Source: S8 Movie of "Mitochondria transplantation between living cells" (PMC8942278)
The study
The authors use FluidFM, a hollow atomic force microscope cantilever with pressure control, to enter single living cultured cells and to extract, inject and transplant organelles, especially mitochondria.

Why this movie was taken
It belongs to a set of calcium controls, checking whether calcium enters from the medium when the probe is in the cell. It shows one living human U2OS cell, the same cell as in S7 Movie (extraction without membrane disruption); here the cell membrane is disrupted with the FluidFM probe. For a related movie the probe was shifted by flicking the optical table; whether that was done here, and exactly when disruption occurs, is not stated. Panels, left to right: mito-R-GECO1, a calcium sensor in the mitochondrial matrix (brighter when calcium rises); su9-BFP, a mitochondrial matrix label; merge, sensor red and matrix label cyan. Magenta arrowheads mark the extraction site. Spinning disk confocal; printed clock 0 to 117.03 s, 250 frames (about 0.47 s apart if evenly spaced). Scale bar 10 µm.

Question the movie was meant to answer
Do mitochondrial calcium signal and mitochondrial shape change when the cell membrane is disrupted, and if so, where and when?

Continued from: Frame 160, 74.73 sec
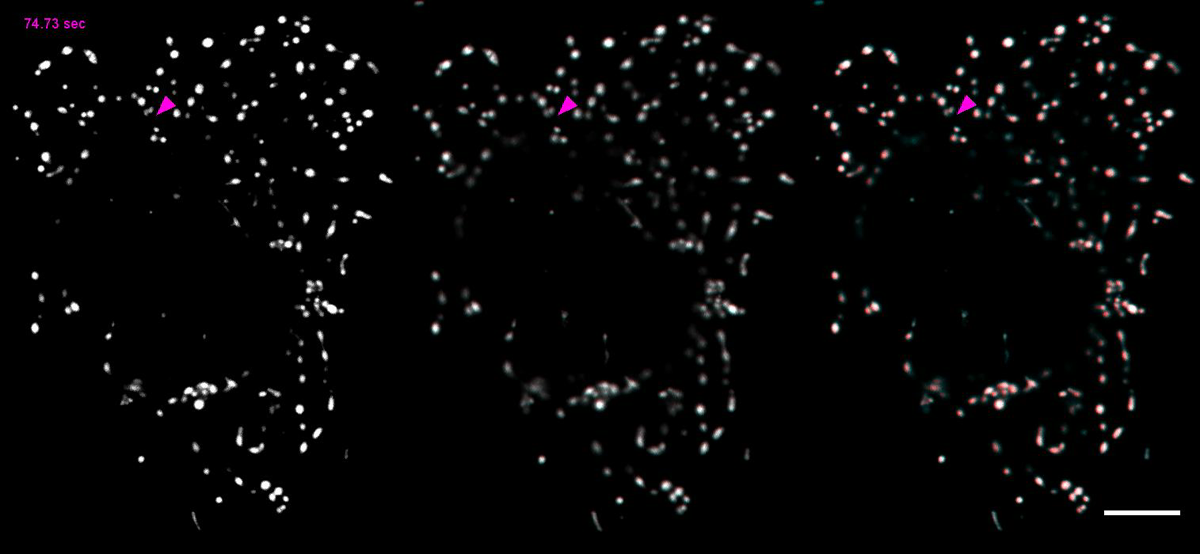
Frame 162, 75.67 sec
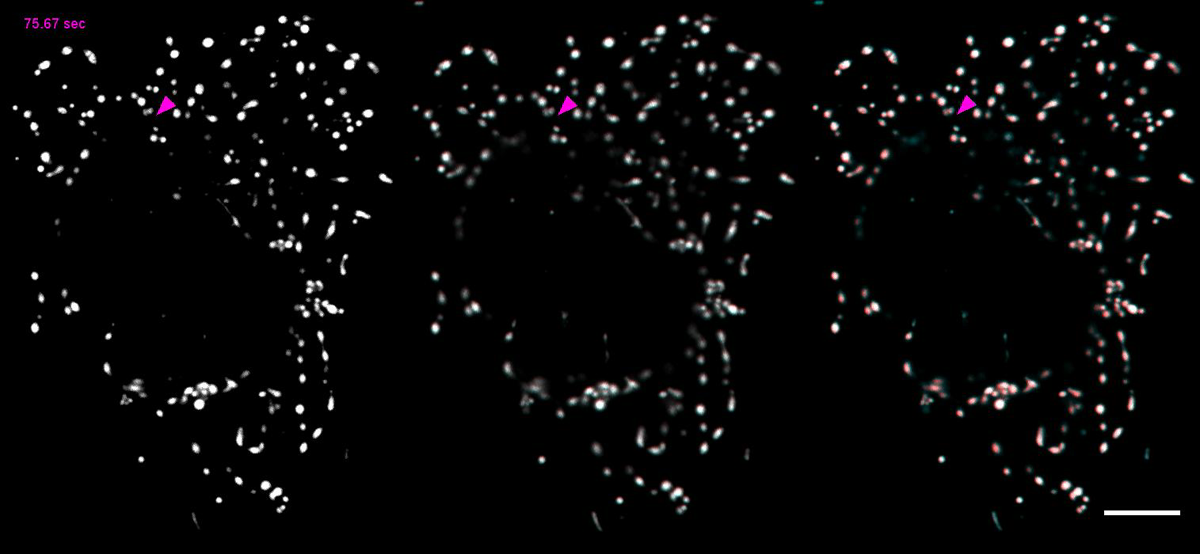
The mitochondria hold their beaded, calcium-loaded state over this second. su9-BFP and mito-R-GECO1 both brighten by nearly a fifth across the cell almost at once, most strongly, by about a third, beside the nucleus and least at the outer edge. The beads do not move sideways, and the two signals rise together, so this is the cell, or the focus, returning toward a better height in the optical section, not fresh calcium uptake. It also shows that part of the earlier fading of both signals came from mitochondria near the nucleus slipping out of the section, rather than from lost matrix or lost calcium.

With the beads sharper, the chains still trace the former tubules. Beyond the nucleus, a thin sensor-filled link still joins two beads in one chain, and a fine strand beside the nucleus still runs into a bead. At least some mitochondria therefore remain continuous, so the beading cannot all be counted as completed fission.

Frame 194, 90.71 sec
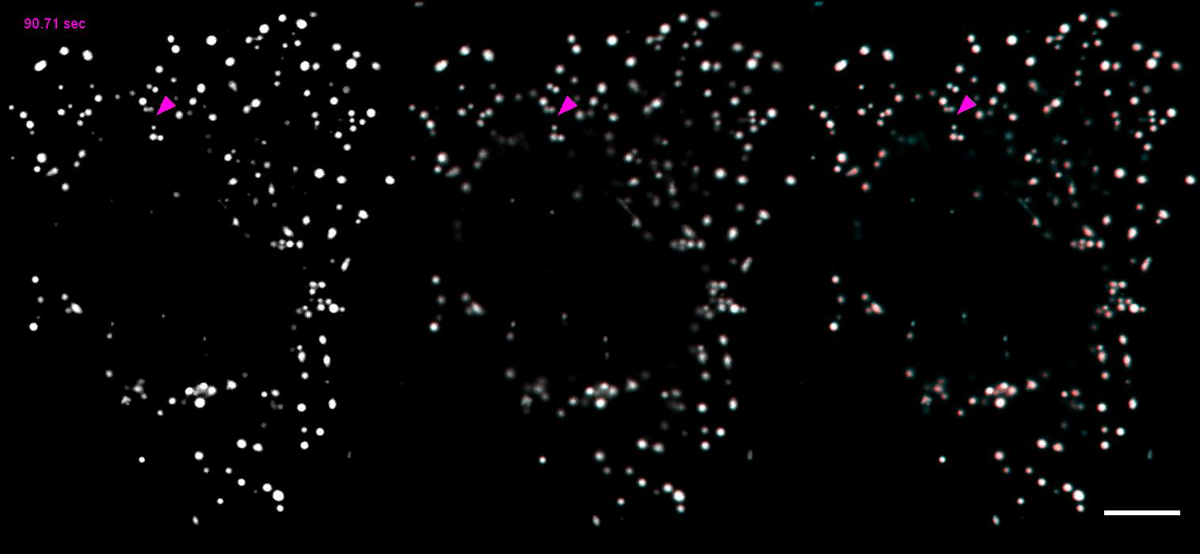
The mitochondria are finishing the change from tubules to separate-looking spheres. Spindle-shaped pieces with tapering ends, on the wounded side and in the chain beyond the nucleus, draw in and round up. A J-shaped tubule toward the far tip resolves into neighbouring spheres by about 81–83 sec, and a thin strand at the tip itself shrinks toward a bead from about 85 sec, so it too was late rather than spared. Both channels show this, as expected for matrix being drawn into the beads. Membrane tension, osmotic swelling and loss of microtubule support are plausible drivers, the last because high calcium can disassemble microtubules.

The fine strand beside the nucleus still persists in su9-BFP and still runs into a loaded bead. It took up calcium when the wave passed, nearly as much as its neighbours, but its mito-R-GECO1 signal has since dropped far more than theirs, so low uptake does not simply explain its lasting shape. Most spheres keep a strong sensor signal: they retain matrix and probably raised calcium, with no sign of recovery to tubules. The field of beads also widens slightly, by about 1% across the cell, with outer beads moving outward by around 0.3 µm, perhaps because the wounded cell is swelling.

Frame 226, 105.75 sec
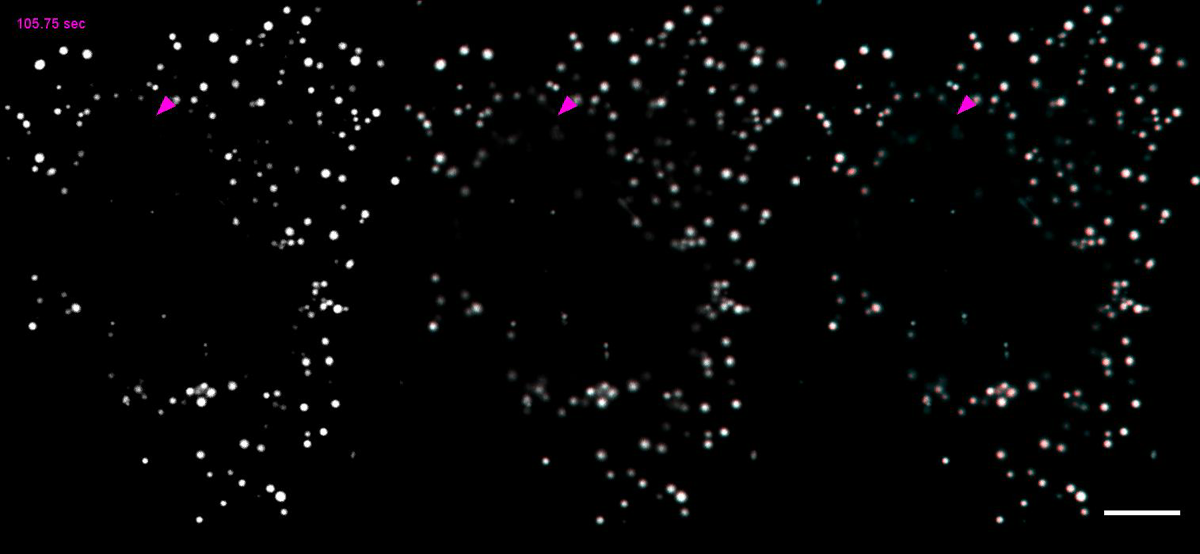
The cell loses its small cluster of mitochondria at the extraction site between 96.8 and 97.3 sec, while its remaining mitochondria finish rounding. The beads just beneath the marked site vanish from mito-R-GECO1 within one frame, but su9-BFP still shows them as faint blurs in the same place for seconds afterwards. They have therefore moved out of the optical section rather than been sucked into the probe. A neighbouring bead beside the site slides about 1.5 µm away from the nucleus over the next six seconds. Mitochondria elsewhere barely respond, so this is probably a local push, pull or release by the probe; a loss of matrix calcium alone would not dim su9-BFP too.

The last spindle-shaped mitochondria, beyond the nucleus and at the far tip, become nearly spherical, and none returns to a tubule. mito-R-GECO1 weakens in many smaller beads, especially between the wound and the nucleus, more than su9-BFP does. This fits slow calcium export or leakage from the matrix, though acidification could contribute; larger spheres still hold a strong signal. The outer beads keep creeping outward.

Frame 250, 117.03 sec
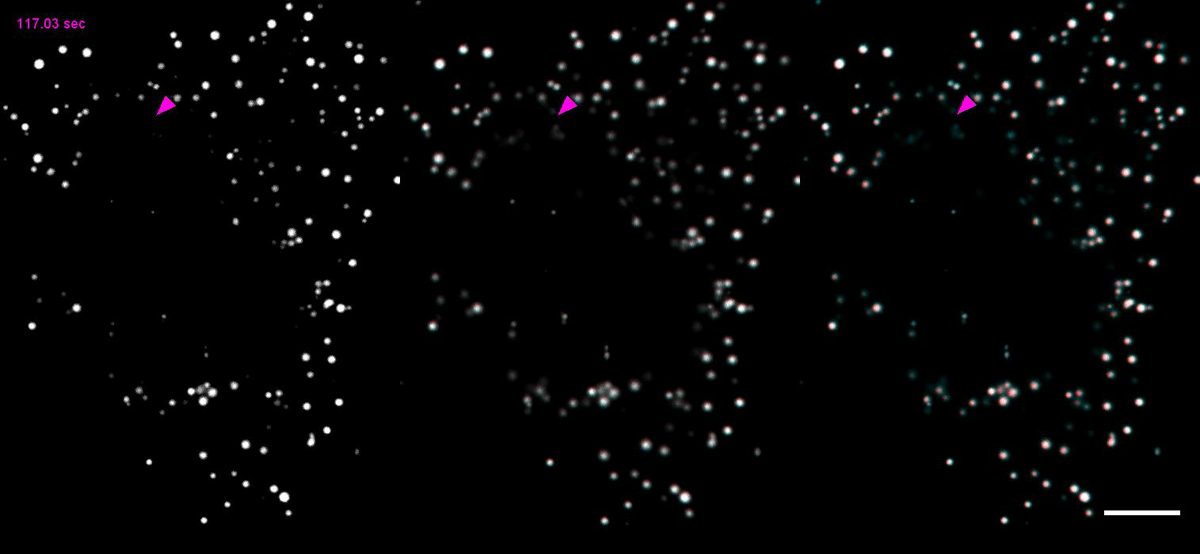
The cell ends the movie without visible mitochondrial recovery, about 90 seconds after calcium first entered the matrix at the wound. Nearly all its mitochondria remain separate-looking spheres, and none re-forms a tubule. The fine strand beside the nucleus, the longest holdout, fades from su9-BFP; it may have rounded up or left focus, so its collapse may only have been delayed. Two beads in a cluster flanking the nucleus, already touching, blend into one outline, but contact cannot be told from fusion at this resolution.

mito-R-GECO1 keeps weakening in smaller beads between the wound and nucleus, while larger spheres stay bright, consistent with slow calcium loss, though focus and bleaching could add to it. The extraction site stays nearly empty.

Many peripheral beads creep outward by up to about half a micrometre in these last 11 seconds. The creep began around 50–60 sec and adds up to about 1 µm since 75 sec for many of them, mostly across the cell's short axis, perhaps because the cell is swelling through its torn membrane. Across the movie, membrane rupture best explains the order: calcium loading spreading from the wound, then beading roughly 30 seconds later.

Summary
The cell's plasma membrane holds back a large calcium gradient, and its mitochondria report when that barrier fails by taking calcium into the matrix, driven by their membrane potential. At 0 sec mito-R-GECO1 was nearly dark and the mitochondria were mostly long tubules. A focus change at 3–4 sec brought no calcium rise. At 14.57 sec the probe pushed mitochondria on both sides of the extraction site apart by about 0.3–0.5 µm, again without calcium. From 23.97 sec mitochondria at the site loaded calcium, probably because the membrane tore. Loading crossed the cell at about 2–3 µm/s near the wound, speeding up to about 8 µm/s, and reached the far tip, about 50 µm away, by 38 sec, while tubules kept their shape. Beading was clear near the wound by 55 sec and at the far tip by 68–70 sec. By the end nearly all visible mitochondria were separate-looking spheres. None re-formed a tubule, although the sensor weakened in many smaller ones. Fission is likely, but thin matrix-free bridges cannot be excluded.

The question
Yes, both change. Mitochondrial calcium rises first at the extraction site, from 23.97 sec, and across essentially the whole cell by 38.07 sec. Shape changes later, from about 50–55 sec near the wound to 68–70 sec at the far tip; su9-BFP confirms it, with tubules at 38.07 sec, beads at 75.67 sec and spheres at 117.03 sec. The movie answers this clearly for where and when. It answers only partly for cause: the moment of tearing is inferred from the calcium rise itself, medium calcium is not separated from ER release, and this is one cell. The related movies help. In the same cell before disruption, the sensor never jumped and only mitochondria near the probe rounded. With mild disruption, the sensor rose severalfold and stayed raised for more than two minutes, yet most tubules kept their form. With EGTA, a pulled tubule beaded with no comparable sensor rise. So a raised matrix signal alone does not guarantee cell-wide rounding, and pulling alone can bead mitochondria locally; the size or duration of the calcium load, or other effects of a larger tear such as swelling, must matter here.

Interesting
1. Mitochondria beaded about 32 seconds after their own loading, mostly within 26–38 seconds, both near the wound and at the far tip. Each may run a slow local process set off by calcium, such as swelling or constriction; alternatively a cell-wide effect of the tear, such as swelling, sets the time, since outer mitochondria also crept outward from around 50–60 sec. I am fairly confident of the delay, not of the mechanism. Test by wounding in calcium-free medium, with uniporter or Drp1 knockout, in media of different osmolarity, and with outer- and inner-membrane labels.

2. The calcium front sped up with distance, and its arrival did not follow distance alone. ER release may relay it, though a widening tear or saturating buffers could too. Within the first long tubule calcium ran ahead of the front, about 12 µm in under two and a half seconds, so a continuous matrix may act as a shortcut. Confidence is moderate. Test with cytosolic and ER calcium sensors, by blocking IP3 receptors or emptying the ER, and in cells with fragmented mitochondria.

3. su9-BFP faded after loading, mostly near the nucleus. A loss of focus probably explains much of it: the signal partly returned at once at 75 sec, the far tip did not dim on loading, and the mildly disrupted cell loaded calcium without any su9-BFP loss. The cell may be changing height as it swells. Confidence is low. Test with z-stacks and a cell-volume marker.

